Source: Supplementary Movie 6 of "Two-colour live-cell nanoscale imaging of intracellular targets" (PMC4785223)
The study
The authors test a pair of membrane-permeable dyes, SiR and ATTO590, attached to Halo- and SNAP-tagged proteins, for two-colour STED super-resolution imaging inside living cells.

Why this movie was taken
It is one of the tests of the dye pair on the endoplasmic reticulum (ER). A living COS-7 cell (monkey kidney, fibroblast-like) expresses Halo-Sec61β, a marker of the ER membrane, labelled with SiR, and SNAP-KDEL, a marker of the ER lumen, labelled with ATTO590. No drug treatment is mentioned for this sample. The colours are not stated for this figure; in the paper's other figures SiR is magenta and ATTO590 green, so magenta is probably membrane and green lumen. Single panel, 10.24 × 10.24 µm, 20 nm pixels, imaged at 22 °C. One two-colour frame about every 2 s; 20 frames, with the printed clock running from 00:00 to 00:38. Scale bar 2 µm. The movie was corrected for bleaching and deconvolved, so brightness over time should be read with care.

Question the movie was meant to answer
How are the two ER markers distributed relative to each other in a living cell, and what does the labelled ER do over time?

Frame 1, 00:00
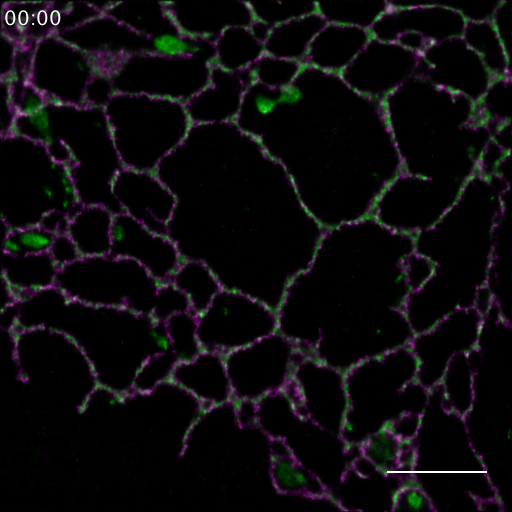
The endoplasmic reticulum (ER) of this COS-7 cell is spread as a thin peripheral network, one continuous membrane enclosing one continuous lumen. In such cells, reticulons and related proteins curve the membrane into tubules, atlastin fuses tubules into three-way junctions, and microtubule motors and growing tips pull out new ones. Sec61β is a tail-anchored subunit of the translocon and marks the membrane; the KDEL tag keeps SNAP in the lumen by retrieving escaped protein from the Golgi. Following both asks whether wall and content can be told apart, and how the network remodels; at 22 °C, motor-driven movement is probably slowed.

Now the network is intact and mostly tubular, with polygons of very different sizes meeting at three-way junctions. Sec61β forms a beaded outline along many tubules, with KDEL signal running between or beside it, as expected for lumen inside membrane, though the narrowest tubules are not cleanly resolved. A mottled, Sec61β-rich patch at upper left may be a small sheet. Several tubules have free ends, candidates for growth or retraction. Bright rounded bodies carry lumenal-channel signal with little Sec61β, so they are probably not ordinary ER; lysosomes or off-target dye are possible, and some lie within ER loops. Channel identities are inferred from the paper's other figures.

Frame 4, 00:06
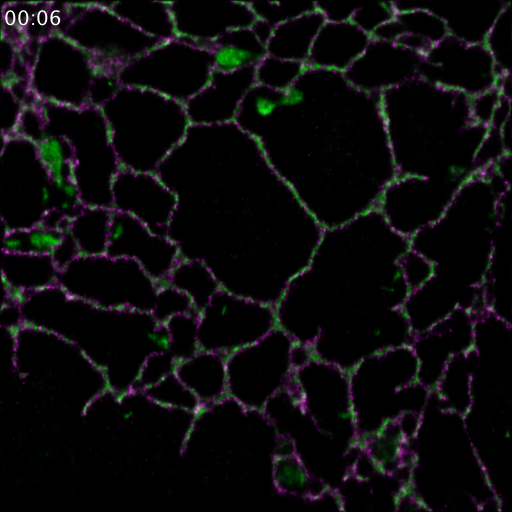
The ER is already remodelling at several sites while two of the rounded bodies travel past it, which suggests the bodies are separate organelles being transported. The uppermost covers about 1.2 µm in 6 s, keeping one direction but slowing from roughly 0.3 to 0.1 µm/s. That persistence fits a motor on a microtubule better than diffusion, and supports late endosomes or lysosomes, though a static view of their content cannot settle it. In its wake, tubules meet at a new junction where it had been. They may have been pulled along or may have fused.

The second body slides down the left side by roughly 0.8 µm, and a tubule that ended freely there now curves around it. In other cells, ER-endosome contacts let the two move together, so tethering is plausible.

Far from both bodies, at upper right, a compact ER patch loosens into separate tubules by 00:02, and by 00:04 one reaches about 1.7 µm down to brush a tangle below. In the lower middle, a strand about 1.2 µm long links two junctions by 00:06, closing a new polygon, by growth and fusion or by peeling off a neighbouring tubule. A short free-ended branch inside another polygon shrinks to a stub within 2 s, probably retracting. The large central polygons persist.

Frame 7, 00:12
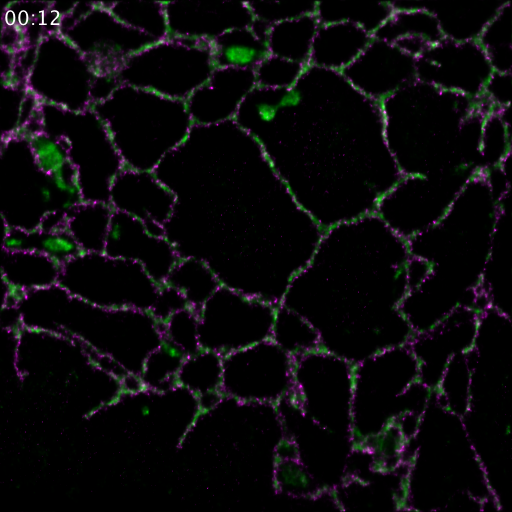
The ER is now rebuilding connections, adding tubules in some places and losing them in others. Near the middle, a short spike beside a small polygon is replaced by a faint tubule reaching the neighbouring junction by 00:10, closing off a new polygon. It probably grew across and fused, a step atlastin mediates in other cells. Further left, a tubule first links near the base of a free-ended branch, then within about 4 s a second strand runs beside the existing tubule for about 1.7 µm. A junction sliding along that tubule, perhaps on a shared microtubule, would explain this, as would a new tubule growing along it.

At upper right, the long tubule that had brushed the tangle loses contact by 00:08 and now ends freely about 0.3 µm short of it. In other COS-7 cells, new tubules often retract before fusing (PMC11494354). Beside the paired strands, a tubule dividing two small polygons breaks and shrinks to a stub, merging them, and a small lumenal-channel body moves about 0.3 µm to the rim of the merged polygon, perhaps tethered there. The uppermost body has nearly stalled. The large polygons persist, so remodelling is local, yet takes only seconds even at 22 °C.

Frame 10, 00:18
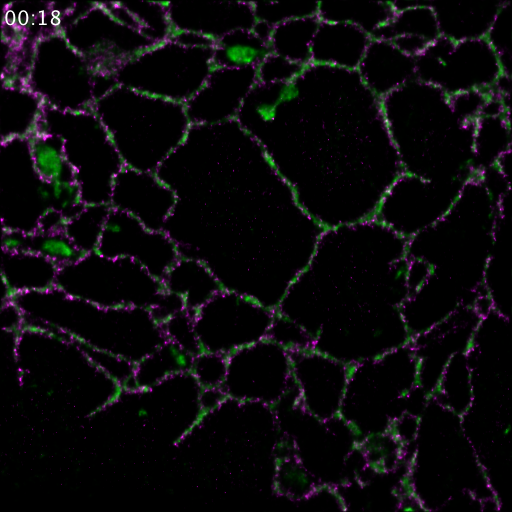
The ER is now rearranging its polygons mainly by moving junctions and linking tubules, while the labelled bodies that travelled earlier are almost parked, so their transport cannot be driving all of the remodelling. At the rim of the large upper polygon, a three-way junction stays in place until 00:16, then slides about 0.4 µm within 2 s, widening one polygon at its neighbour's expense. Membrane tension or a pull on one arm could do this without any fusion.

In the lower middle, a faint free-ended strand meets an upright tubule between 00:16 and 00:18. That tubule kinks toward it and a polygon closes, as expected if the two fused and the new junction is under tension, though tethering would look similar.

At upper right, a dense tangle opens into separate tubules around small gaps. The paired strands at lower left spread apart, confirming two tubules. Several free ends barely change length, so they are probably paused or anchored.

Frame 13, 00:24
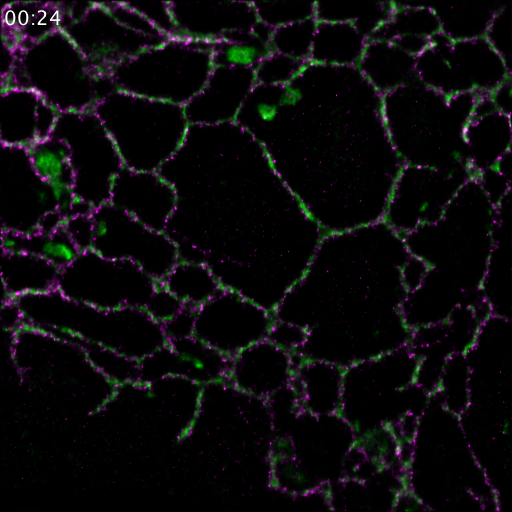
The ER is now closing small polygons and opening others, while the large ones persist. In the lower middle, two tiny polygons above a free-ended tubule collapse within 2 to 4 s, leaving the branch hanging from one strand. Their junctions probably slid together, which shortens total tubule length and would fit relaxing membrane tension; loops vanish this way in other COS-7 cells (PMC11494354). The branch's base shifts about 0.4 µm while its tip hardly moves, which supports tip anchoring and shows that a branch can lengthen without growing at its tip. Near the top, two closely parallel tubules draw into one thick strand; fusion and close apposition look alike here.

At upper left the reverse occurs: a thick strand opens into two tubules around a new polygon by 00:24, from either paired tubules separating or a junction sliding.

The thin bridge of the two-lobed body in the large upper polygon fades gradually to under half its 00:18 brightness, with little movement of either lobe. It had faded as far at 00:08 and recovered, so stretching or a change of focus is likelier than fission. Further left, a small body and the neighbouring ER tubule shift together, consistent with tethering.

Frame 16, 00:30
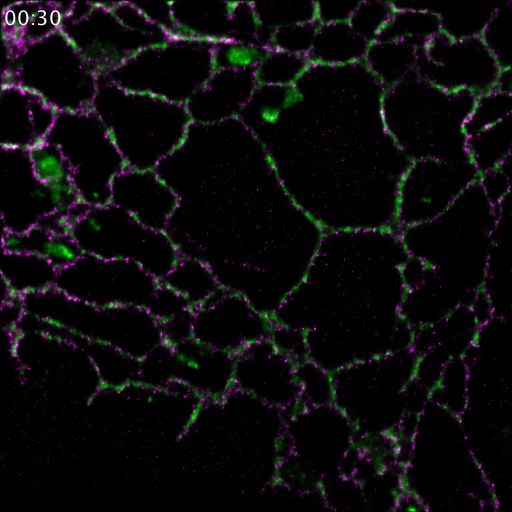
The ER now completes a link at upper right, where a tubule that has ended freely since 00:08 joins the tangle below it. At 00:24 cytoplasm free of ER still separates them by about 0.3 µm. A stub reaches up from the tangle by 00:26, and by 00:28 both Sec61β and KDEL run through, holding at 00:30. Growth and fusion are likely, though tethering would look similar.

The free-ended branches also change length. The lower-middle branch shortens from about 1.2 to 0.9 µm over 6 s because its base descends toward the tip, which hardly moves, reversing the earlier lengthening. The branch to its left shortens from both ends: its junction slides about 0.3 µm outward while its tip draws back about 0.2 µm. An anchored tip, perhaps on a microtubule or another organelle, therefore fits the first branch but not the second.

At lower left, the lower of the paired tubules develops a gap by 00:26 that persists, suggesting a break there, although a segment thinned or out of focus would look alike. Above it, two tiny polygons contract into a Sec61β-rich cluster within 2 s, consistent with converging junctions; a small sheet is also possible.

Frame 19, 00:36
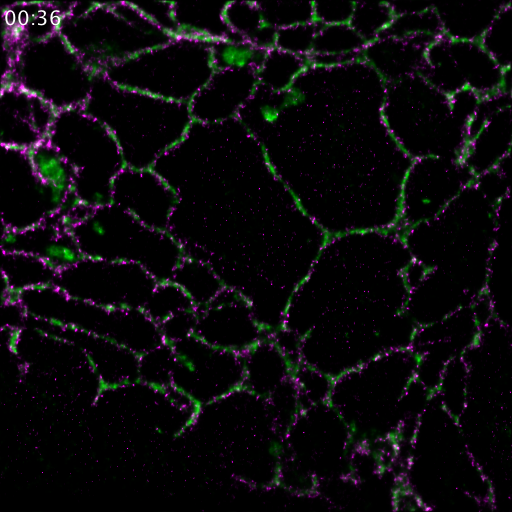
The ER now extends a tubule along the roof of the large upper polygon. Beyond a junction there, the new strand is absent at 00:30, reaches about 0.3 µm by 00:32 and 0.7 µm by 00:34, and at 00:36 meets the far junction about 1 µm away, closing a narrow polygon. Its end advances step by step about 0.2 µm from the older tubule, which fits growth better than two tubules separating, perhaps along a shared microtubule. At roughly 0.2 µm/s it is slower than the mean of about 1.1 µm/s for new tubules in other COS-7 cells (PMC11494354), probably partly because of the cool stage. At the lower margin, a faint free-ended tubule reaches about 0.8 µm into ER-free cytoplasm, probably also by growth.

The lower-middle branch keeps shortening, to about 0.8 µm, as its base descends and its tip stays nearly still. A second strand meets its shaft by 00:32, enclosing a small triangle that narrows by 00:36. At upper right, a strand that crossed a polygon swings against the newly joined tubule, its far end apparently loose.

Right of the central polygons, an upright tubule thins to a gap, clearest at 00:36, but sparse label or focus can mimic a break. The labelled bodies remain nearly parked, so this remodelling does not need their transport.

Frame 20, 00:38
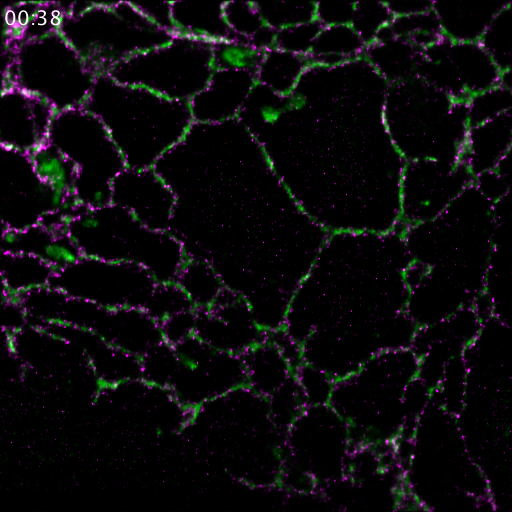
The ER is still shifting small connections when the movie ends, but its last 2 s close no clearly new polygon. In the lower middle, the short link that joined an upright tubule at 00:18 was faintly labelled at 00:36 and shows again as an arch. It faded and returned earlier too, near 00:28, so this is probably the same link made visible again rather than new growth. Likewise, the upright tubule right of the central polygons carries signal across its gap again, so it had probably not broken. At upper right, the lower arm of a curved tubule fades from its path; it also faded near 00:28 and was back at 00:30, so sparse label or defocus is likelier than retraction.

The strand that met the lower-middle branch now lies against its base as the triangle between them closes, as if their junction were zipping down the branch, while the tip barely moves. A small lumenal-channel body turns and shifts slightly toward nearby ER.

The two-lobed body shows its thin bridge more clearly again, so its fading was probably thinning or defocus, not fission. The large central polygons survive all 38 s, with Sec61β and KDEL tracing the same tubules.

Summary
The peripheral ER of this COS-7 cell is a continuous tubular membrane around a shared lumen. It keeps a durable framework while its small connections turn over within seconds. In other cells, curvature proteins shape the tubules, atlastin fuses them, and motors pull on them.

From 00:00 to 00:12, two lumenal-channel bodies moved, one of them persistently for over a micrometre, and nearby ER changed with them. Remodelling far from them began at once, however, and continued after they nearly parked. New tubules apparently closed polygons in the lower middle by 00:06, near the middle by 00:10 and in the lower middle again by 00:18. At upper right a long tubule lost its contact by 00:08, ended freely, and rejoined the ER below by 00:28. A roof tubule advanced about 1 µm from 00:30 to 00:36 and closed a narrow polygon. Junctions slid, most clearly from 00:16 to 00:18, and tiny polygons collapsed by 00:24. One of the paired lower-left tubules kept a gap from 00:26, perhaps a break; several other gaps refilled within seconds, so sparse label or defocus explains many of them. The large central polygons changed outline but survived all 38 s. A balance of tension-driven sliding and new tubule growth, as modelled for COS-7 ER (PMC11494354), would give this pattern, but no force was tested here.

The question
This movie answers the question partly. Sec61β and KDEL report the same network throughout. In the sharpest early frames (00:00, 00:12), Sec61β forms beaded outlines with KDEL between or beside them, as expected for membrane around lumen. In live COS-7 cells tubules average 96 nm across (PMC6314542), so the narrowest are not cleanly resolved, and by 00:30 to 00:38 the sparser, noisier signal makes that arrangement hard to judge. Channel identities are also inferred.

The dynamics are clearer. Comparing 00:00, 00:12, 00:24 and 00:38 shows local rearrangement around persistent large polygons. Sampling every 2 s shows where tubules meet or part, but cannot prove fusion, fission or the force responsible.

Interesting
First, free-ended branches can change length as their bases slide. The lower-middle tip barely moves over short intervals, though it creeps roughly 0.4 to 0.5 µm inward overall, so any anchor is imperfect. The branch to its left draws in from both ends, so anchoring is not general. I am moderately confident about the first branch only. Imaging microtubules and nearby organelles, then depolymerising microtubules, would test anchoring.

Second, the bodies carrying lumenal-channel signal lack matching Sec61β and often sit against ER loops. In the study's mitochondria-ER movie, the channel marking mitochondria also fills a rounded, ER-free body, although most mitochondria there are only outlined. That favours off-target dye, or dye gathered in lysosomes, over KDEL cargo, if the dye in that channel is the same. I am fairly sure the bodies are not ordinary ER, but unsure of their identity. LAMP1 co-imaging, dye on cells without SNAP and depletion of tether proteins would help.

Third, KDEL-rich stretches change position along tubules. In the lower-middle branch, the richest stretch lies near the tip at 00:24, mid-branch at 00:30 and near the base at 00:38. This could reflect moving lumen content or local swelling, but confidence is low because of bleaching correction and deconvolution. Faster imaging of raw data, with photoactivated lumenal protein, would test it.

